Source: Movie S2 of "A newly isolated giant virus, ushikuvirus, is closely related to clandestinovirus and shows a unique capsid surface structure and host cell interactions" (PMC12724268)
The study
The authors isolate ushikuvirus, which infects the free-living amoeba Vermamoeba vermiformis (strain CDC-19, ATCC 50237; grown in PYG medium at 26°C). They describe its genome and particle structure, and follow what happens to the amoebae after infection by light and electron microscopy, cell counts and virus titration.

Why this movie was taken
It shows uninfected amoebae, as the comparison for Movie S1, which shows infected cells (MOI 10) at 58-62 h post-infection. There is one panel of unlabelled cells in greyscale transmitted light; no fluorescent marker is mentioned. The exact optics for the movies are not stated (phase contrast is used elsewhere in the paper). Images were captured every 15 s for 4 h and played at 15 frames per second; the file has 961 frames, but only about half appear distinct. No clock, label or scale bar is visible in the first and last frames. The identification rests on the caption and file name.

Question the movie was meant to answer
How do uninfected Vermamoeba cells move and change shape over four hours, for comparison with infected cells?

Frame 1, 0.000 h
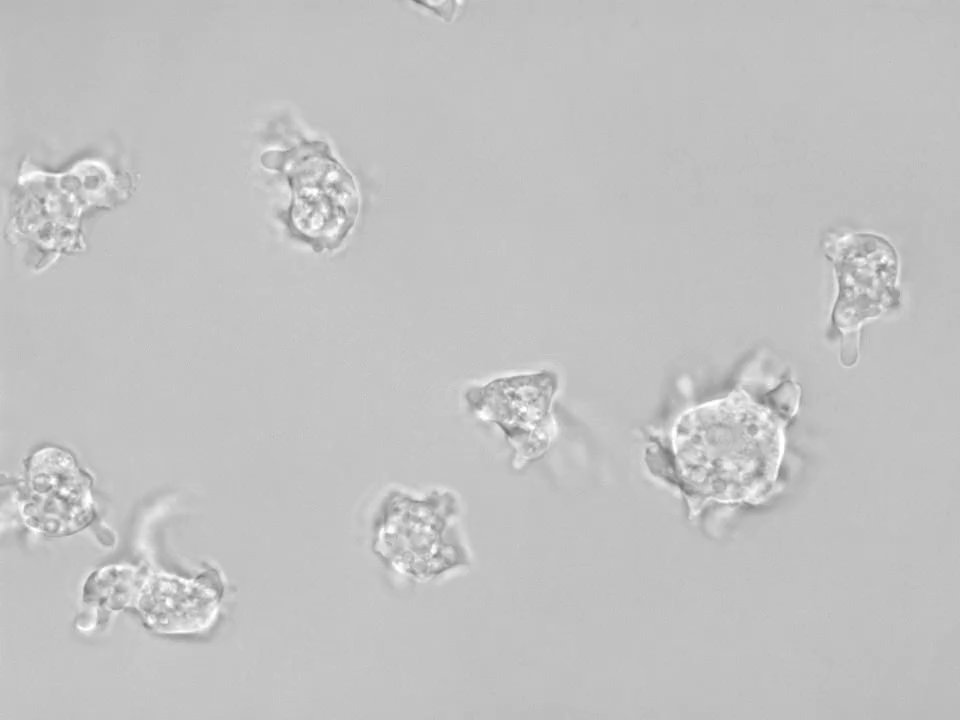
These are uninfected *Vermamoeba vermiformis*, free-living amoebae that in nature crawl over surfaces and engulf bacteria, but here feed by taking in nutrients from the rich PYG medium. In amoebae generally, actin assembly and myosin contraction in the cortex push out clear, organelle-free pseudopods, and granular cytoplasm flows in behind; contractile vacuoles expel water. *Vermamoeba* typically crawls as a slug-like cell led by one broad front. Giant viruses of amoebae take over this cytoplasm to build their factories, so the movie sets the baseline of motility and shape against which infected cells will be judged.

At the start the cells look alive and active, with no obvious smooth-walled cysts. Their bodies are packed with granules and vacuoles, while clear blunt projections extend from several, such as the finger below the rightmost cell. Few have the classic slug form: most are irregular, with several projections, and some extensions blur out of focus, so they probably rise into the medium, suggesting partial attachment. One much larger, rounded cell carries thin flaps around its edge and a smooth central disc, probably its nucleus; it might be nearing division or simply be oversized. A single frame cannot show which projections are advancing or retracting.

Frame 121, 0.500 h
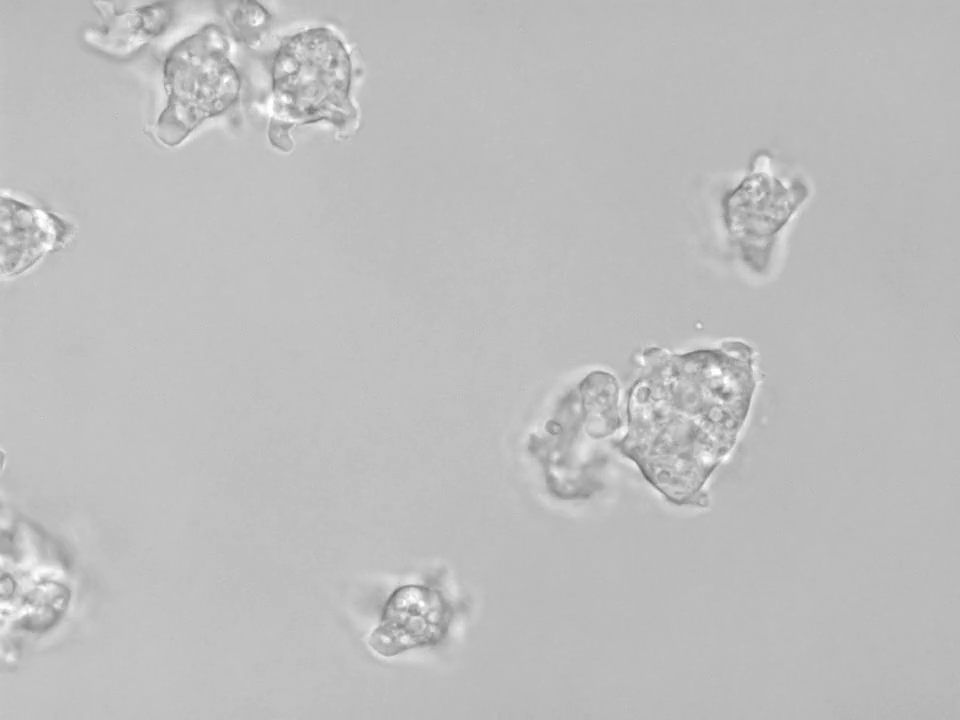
The amoebae keep remodelling their cortex, but most of this effort changes their shape rather than carrying them far. The cell whose clear finger was visible at the start lost it within minutes, sent a long extension out elsewhere, rounded up, elongated out of focus and ended compact with several short projections, little more than one body length away. Competing actin-driven fronts on a weakly gripping cell would probably do this, since a pseudopod that fails to anchor is pulled back by myosin contraction. Cells head in different directions, so flow of the medium does not explain their movement.

The giant cell stays nearly in place, but it swaps its rounded body and thin flaps for a broader, angular outline with short corner lobes, probably by spreading on the substrate. It has not divided, so the suggestion that it was nearing division gains no support. A smaller neighbour crawls up and stays beside it; their outlines remain separate, with no sign of fusion or engulfment.

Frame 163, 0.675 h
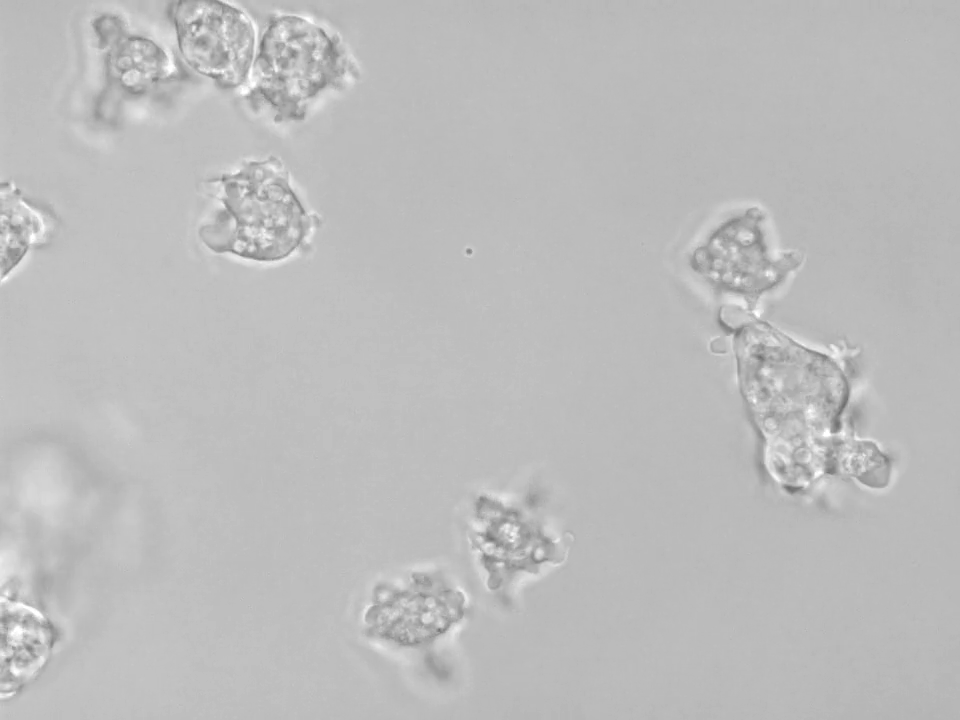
The amoebae can switch from reshaping on the spot to sustained crawling. One newcomer enters near the upper group and travels about four body lengths in roughly five minutes, ending just below that group. Nearby cells stay almost put, so a current is unlikely. My earlier view that most effort goes into shape rather than travel was therefore too general. This cell has probably gained better grip or kept one actin-rich front dominant.

The giant cell also moves, and its cortex now pulls in several directions. Short clear lobes bud around its upper edge, a waist forms behind them, and the body stretches to a tapered end. A granule-filled side lobe with a clear cap then appears within about thirty seconds, consistent with cytoplasm streaming into a new pseudopod. The waist has not cut the cell in two, so it probably reflects uneven contraction rather than division.

Contacts are brief and repeatable: the small neighbour has crawled away, while the giant's upper end meets another cell, draws back from it, and within thirty seconds touches it again through a clear tip. Both outlines persist, with no clear fusion or engulfment.

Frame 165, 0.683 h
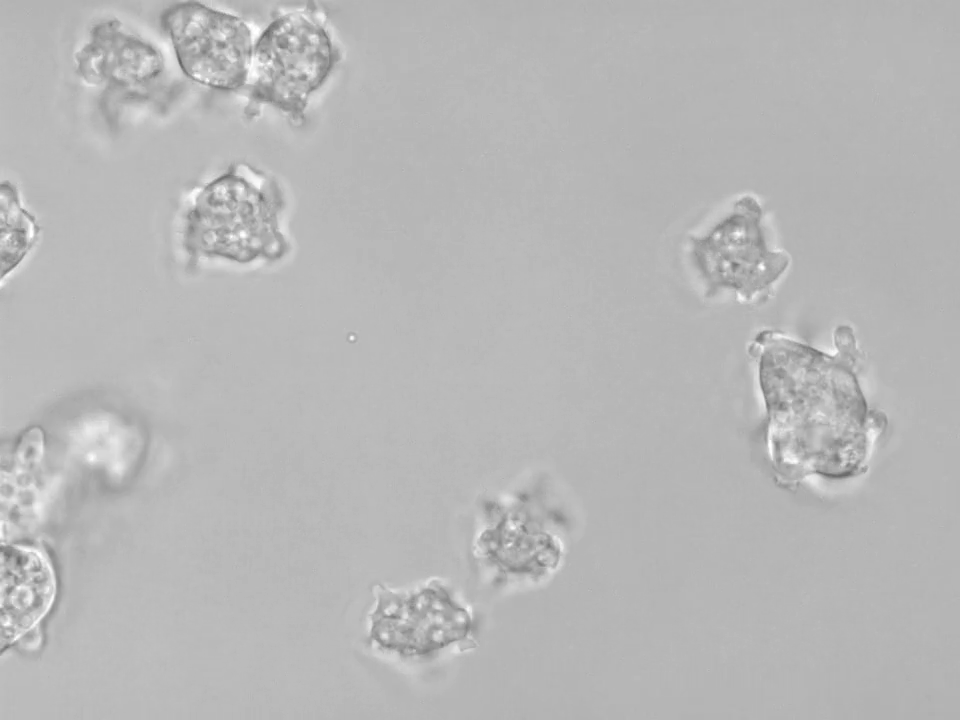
The giant cell takes back its extensions and gathers its cytoplasm into one broad mass, probably as myosin contracts the cortex around pseudopods that lost their actin support or grip. The waist and granule-filled side lobe are gone, leaving a blocky body with a few short clear lobes. A waist that relaxes like this argues further against division. The cell has also separated from its upper neighbour, and both outlines are intact, so that contact was not fusion.

Other cells turn over projections too: the cell below the upper group has lost its large clear lobe and now bears smaller ones elsewhere. At the left edge, a vacuole-rich extension has appeared beside an out-of-focus cell, either by crawling in or by settling into focus.

All this takes about thirty seconds. The preceding half minute brought shape changes of much the same size, so this is probably the ordinary pace of these cells rather than a sudden shared response: each lobe lasts only as long as its actin network, and several are lost and replaced every minute.

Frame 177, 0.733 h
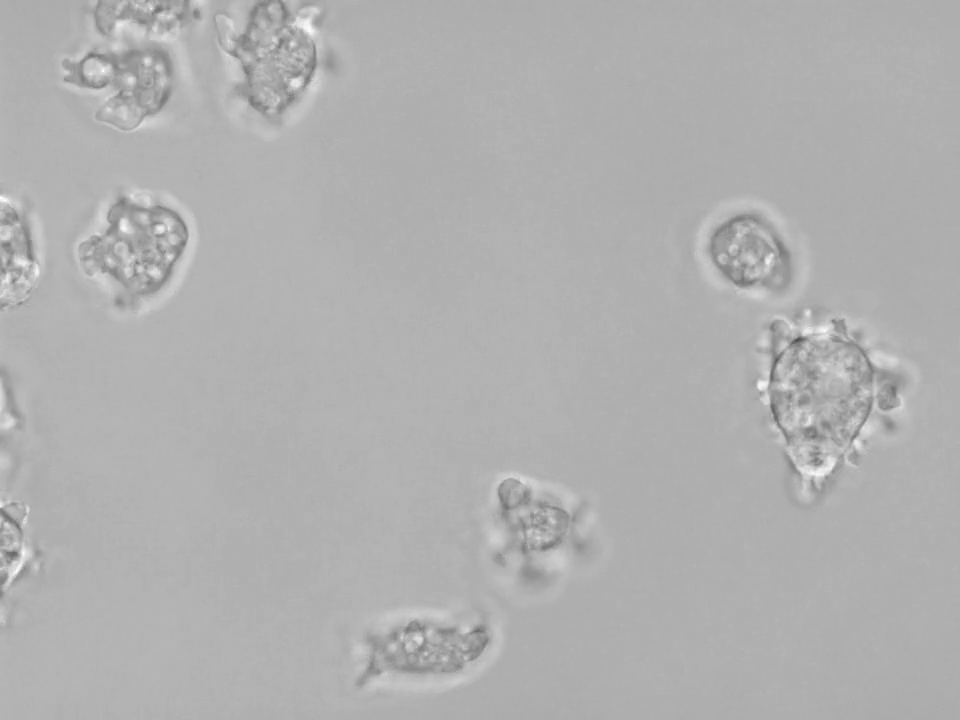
The amoebae alternate between making and withdrawing projections, and each cell does so on its own schedule. The giant cell's cortex switches from a few lobes to many short projections all around its edge while the body rounds up, then tapers at one end. Probably many small actin sites compete and none wins, since the cell stays in place. Its smaller neighbour instead pulls in every visible projection within three minutes and becomes a smooth oval. That is far too fast for a cyst, so it is probably cortical contraction.

The cell below the upper group crawls steadily about one body length toward the left edge, while the lowest cell draws out into a near slug shape with a spiky tail but hardly advances: polarity alone does not guarantee grip. The touching upper pair separates with both cells intact. Their neighbour extends a broad clear pseudopod, and a large round vacuole fills another of its lobes; it could be contractile or endocytic, and I cannot see it empty.

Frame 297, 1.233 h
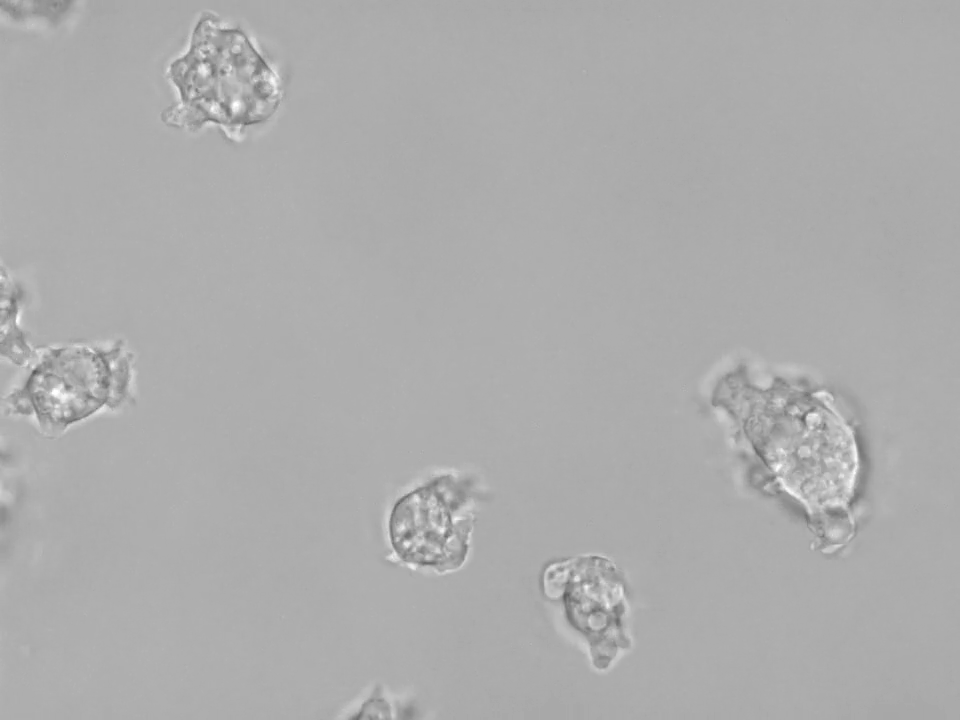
The uninfected amoebae keep switching between remodelling in place and crawling away, which probably reflects how long one actin-rich front stays dominant and gripped. The lowest cell, which earlier looked polarised but stuck, stretches into a slender slug and leaves the field within about 12 minutes. The remaining upper cell reshapes its lobes for half an hour and barely moves.

The smooth oval neighbour sends out projections again within five minutes, confirming that its rounding was reversible contraction rather than encystment. It later presses against the giant cell's projections for about three minutes, then detaches and crawls roughly two and a half body lengths away in four minutes, passing another small cell without joining it. It was not engulfed, so meeting a much larger cell is just another brief contact.

The giant cell rounds up repeatedly. Its body is also briefly constricted, with a smooth rounded lobe on one side, but it is nearly round again within about four minutes, probably because cortical contraction was uneven. It then replaces its scattered short projections with a broad lobe at one end and a rounded bulb at the other. It ends less than a body length from where it began and still has not divided, so which end leads is unclear.

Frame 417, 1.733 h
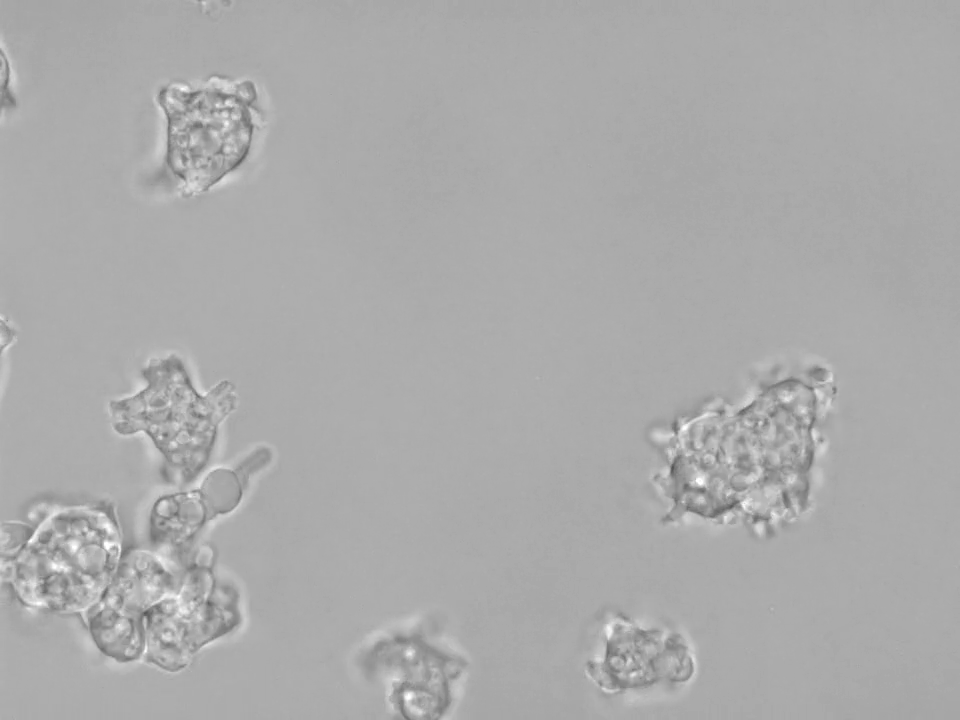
The amoebae gather into a loose group beside the left edge, probably because crawling cells meet and briefly stick. Two cells are near that edge at first; others come in from outside the field over about 20 minutes, until at least four press together, and the group then opens out. Boundaries remain visible between most bodies, so contact is likelier than fusion, although overlap hides the exact number. In *Acanthamoeba*, tupanvirus infection makes cells aggregate (PMC6336878); here, uninfected cells group too, so clustering alone would not indicate infection.

One grouped cell carries a smooth, granule-free sphere ending in a clear finger. Thirty seconds earlier it had only a small clear cap there. Such fast, organelle-free swelling is typical of a bleb, where pressure lifts the membrane off the actin cortex, though a swollen vacuole or local damage is possible.

The giant cell tapers, pinches into two lobes, then within several minutes largely loses the waist and regains many short projections. Granules fill both lobes and no boundary persists between them. Another waist that relaxes suggests passing contraction, though an abortive division cannot be excluded. The upper cell keeps remodelling nearly in place.

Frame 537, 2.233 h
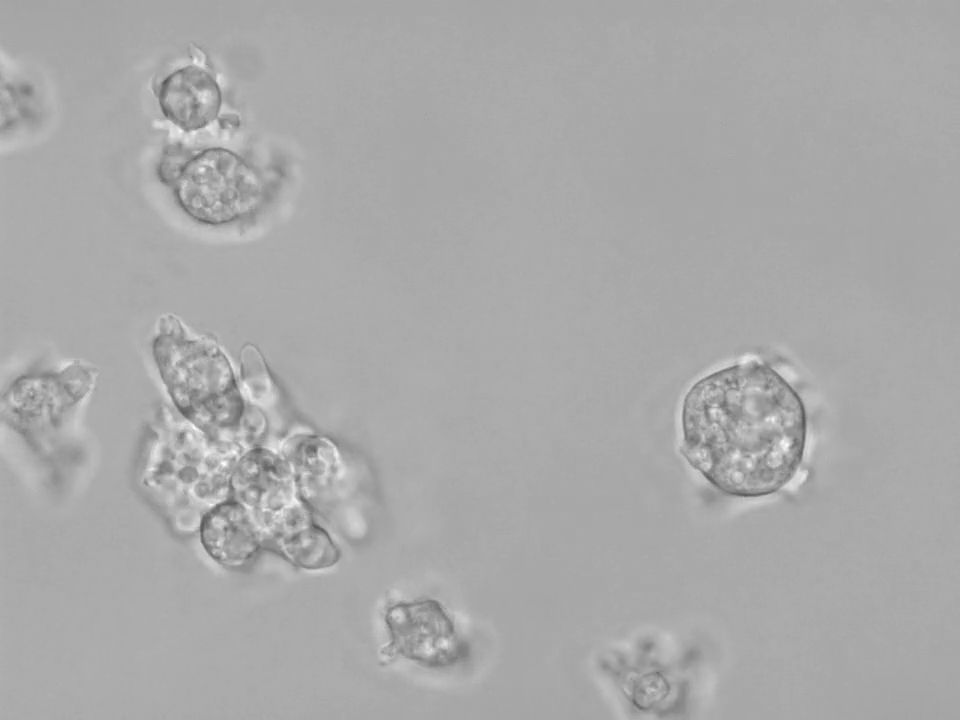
The amoebae keep their group together for the whole half hour while constantly trading places within it, so their adhesion is probably weak enough to slide yet strong enough to hold. The cells first string out in a chain, then pile into a compact cluster that has moved clear of the left edge, with some bodies above or below the focal plane. Clear pseudopods still push from its margin, so these cells remain motile. This qualifies my earlier remark that contacts are brief: individual contacts may be, but the group lasts. The smooth sphere shrinks within thirty seconds as granular cytoplasm fills its base, and within about a minute it has merged into a rounded, intact cell that stays in the group. Such rapid recovery fits a bleb retracted by a rebuilt actin cortex and argues against lasting damage.

The giant cell loses its waist, then its short projections, and ends nearly round and smooth with a few thin flaps. Even cortical contraction or weaker grip would explain this; rounding before division is possible, but no division follows yet.

A newcomer from above settles beside the upper cell, with both outlines distinct.

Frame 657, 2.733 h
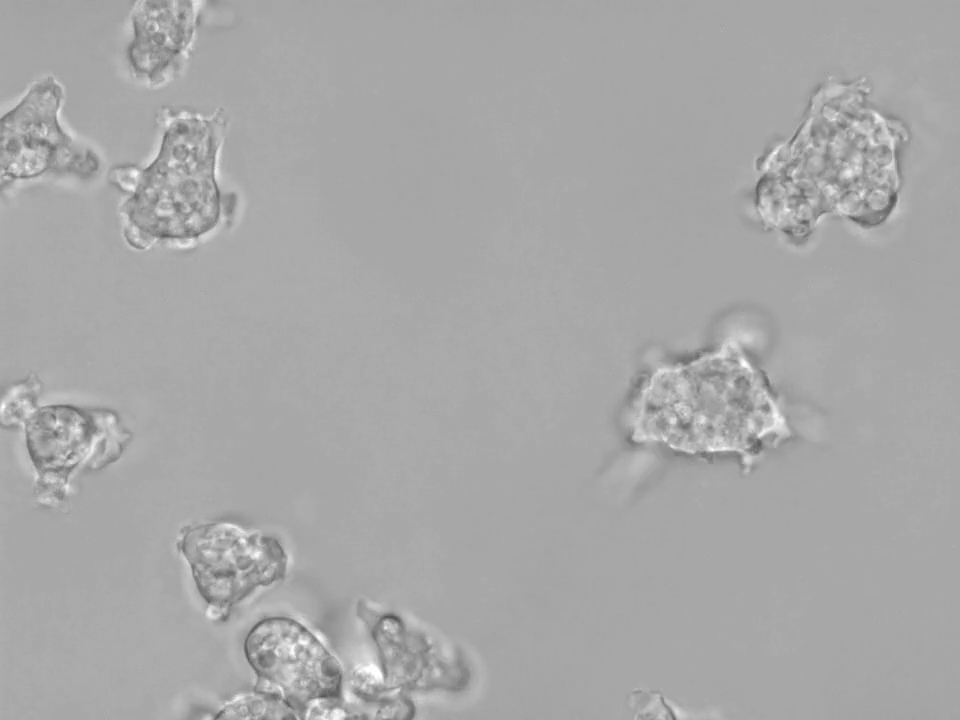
The amoebae loosen their group while it shifts two to three body lengths toward the lower edge, probably through crawling by its members, since the upper cells and the giant cell stay near their places and argue against a current. A lone neighbour stretches into a slug and touches the group, while another member ends up detached beside it. Bodies that overlap midway later show separate outlines again, which supports weak, reversible adhesion rather than fusion.

The giant cell's rounding did not lead to division. Within five to ten minutes its cortex raises flaps and then many short projections, and it ends angular, with long extensions out of focus, probably lifted into the medium.

A second very large, vacuole-packed cell crawls in from outside the field during the last three minutes. Its margin hesitates at the edge for about two minutes, then the whole body comes into view within about one. It is therefore not a daughter of the giant, and the giant is not unique in this culture. The notch in its outline has no boundary running across the body behind it, so it is probably an uneven lobe on one cell.

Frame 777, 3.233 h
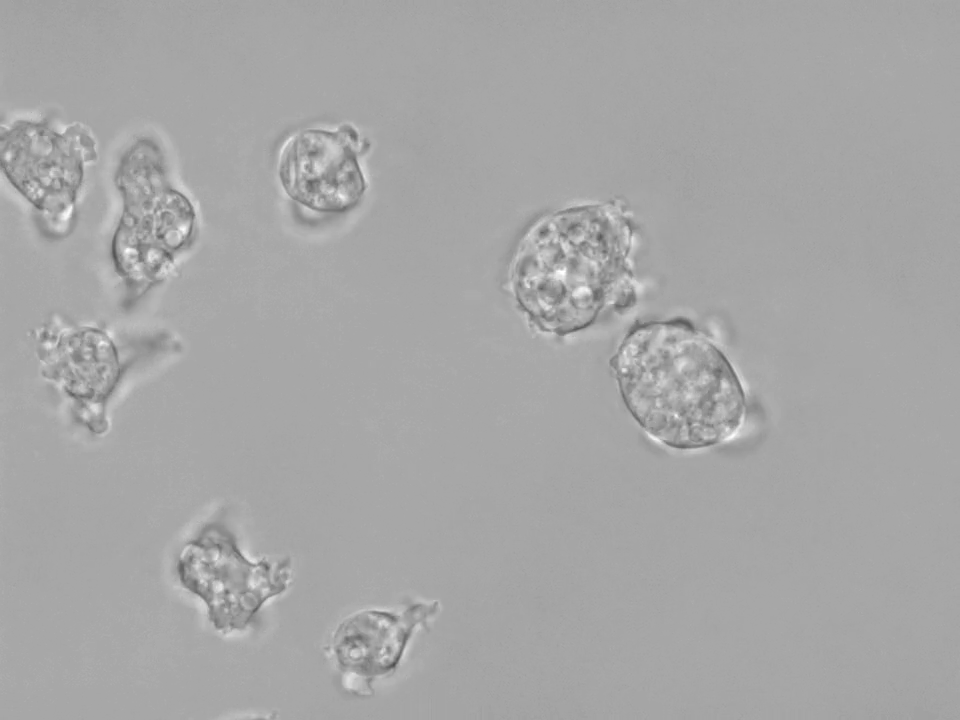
The amoebae dissolve their group, showing that even adhesion lasting more than an hour is reversible. Members stay clustered near the lower edge for about fifteen minutes, then separate over roughly ten; the two left fully in view stand apart, with projections, and others probably crawled out of the field. Three upper cells likewise line up almost touching, then part with outlines intact.

The second very large cell crawls about two body lengths to the giant's side within two minutes, so great size does not prevent fast travel. As it goes, its lobed outline rounds up into one compact body. It then nearly stops, perhaps because no single front keeps its grip, and the pair stays close without fusing or engulfing.

The giant pulls in its long extensions, cycles through short lobes, and ends as a smoother oval. Having seen this rounding reverse before, I read it as cortical contraction, not division or encystment.

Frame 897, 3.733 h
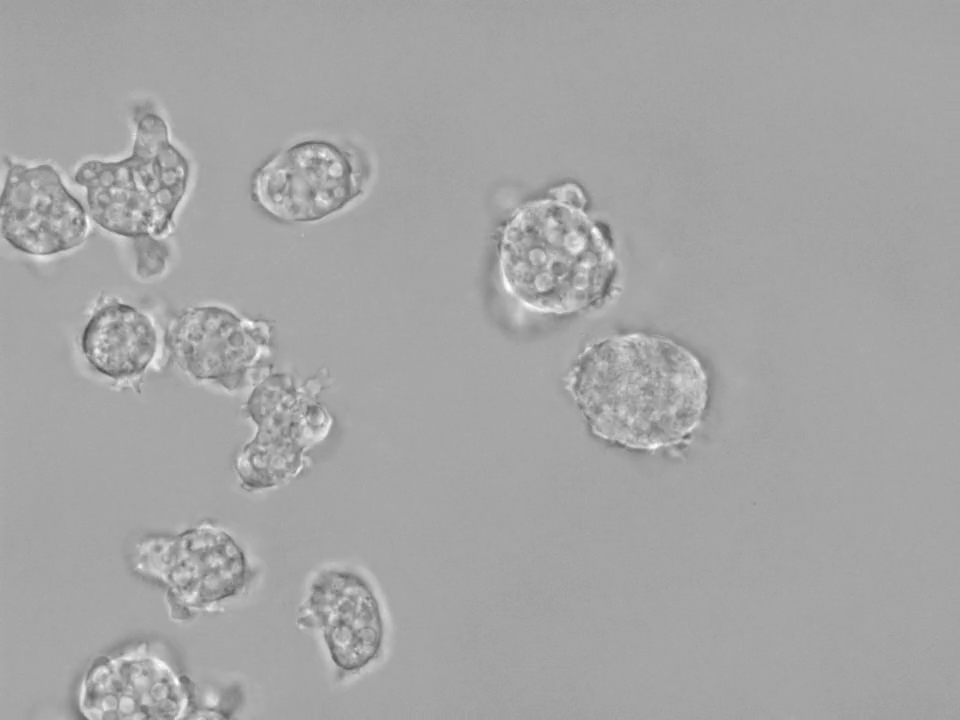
The amoebae again split between fast travel and remodelling in place, and their large members still favour the latter. Two ordinary-sized cells crawl in by different routes. One comes from above, passes the companion, brushes the solitary upper cell and within about ten minutes reaches a cell farther left. The other enters from the side nearer the giant, presses against it within two minutes and lodges in the notch between the big pair. Over the next ten to fifteen minutes it works its way round the outside of the companion, lets go and crawls on to the left-hand cells. Both big cells keep their outlines throughout, so a visitor held close for many minutes is neither fused nor engulfed, and its grip is reversible.

The giant raises a few pointed flaps, then blunt lobes, and smooths again within about fifteen minutes, so its cortex still assembles and retracts projections without one front winning. Its companion pushes a lobe toward it, touches it for some twenty minutes, then rounds up and separates. Neither divides. The giant's vacuoles now look indistinct, more likely from a focal shift than from their loss.

New contacts form among the left-hand cells, consistent with repeated weak adhesion, and another large, vacuole-packed cell enters from below.

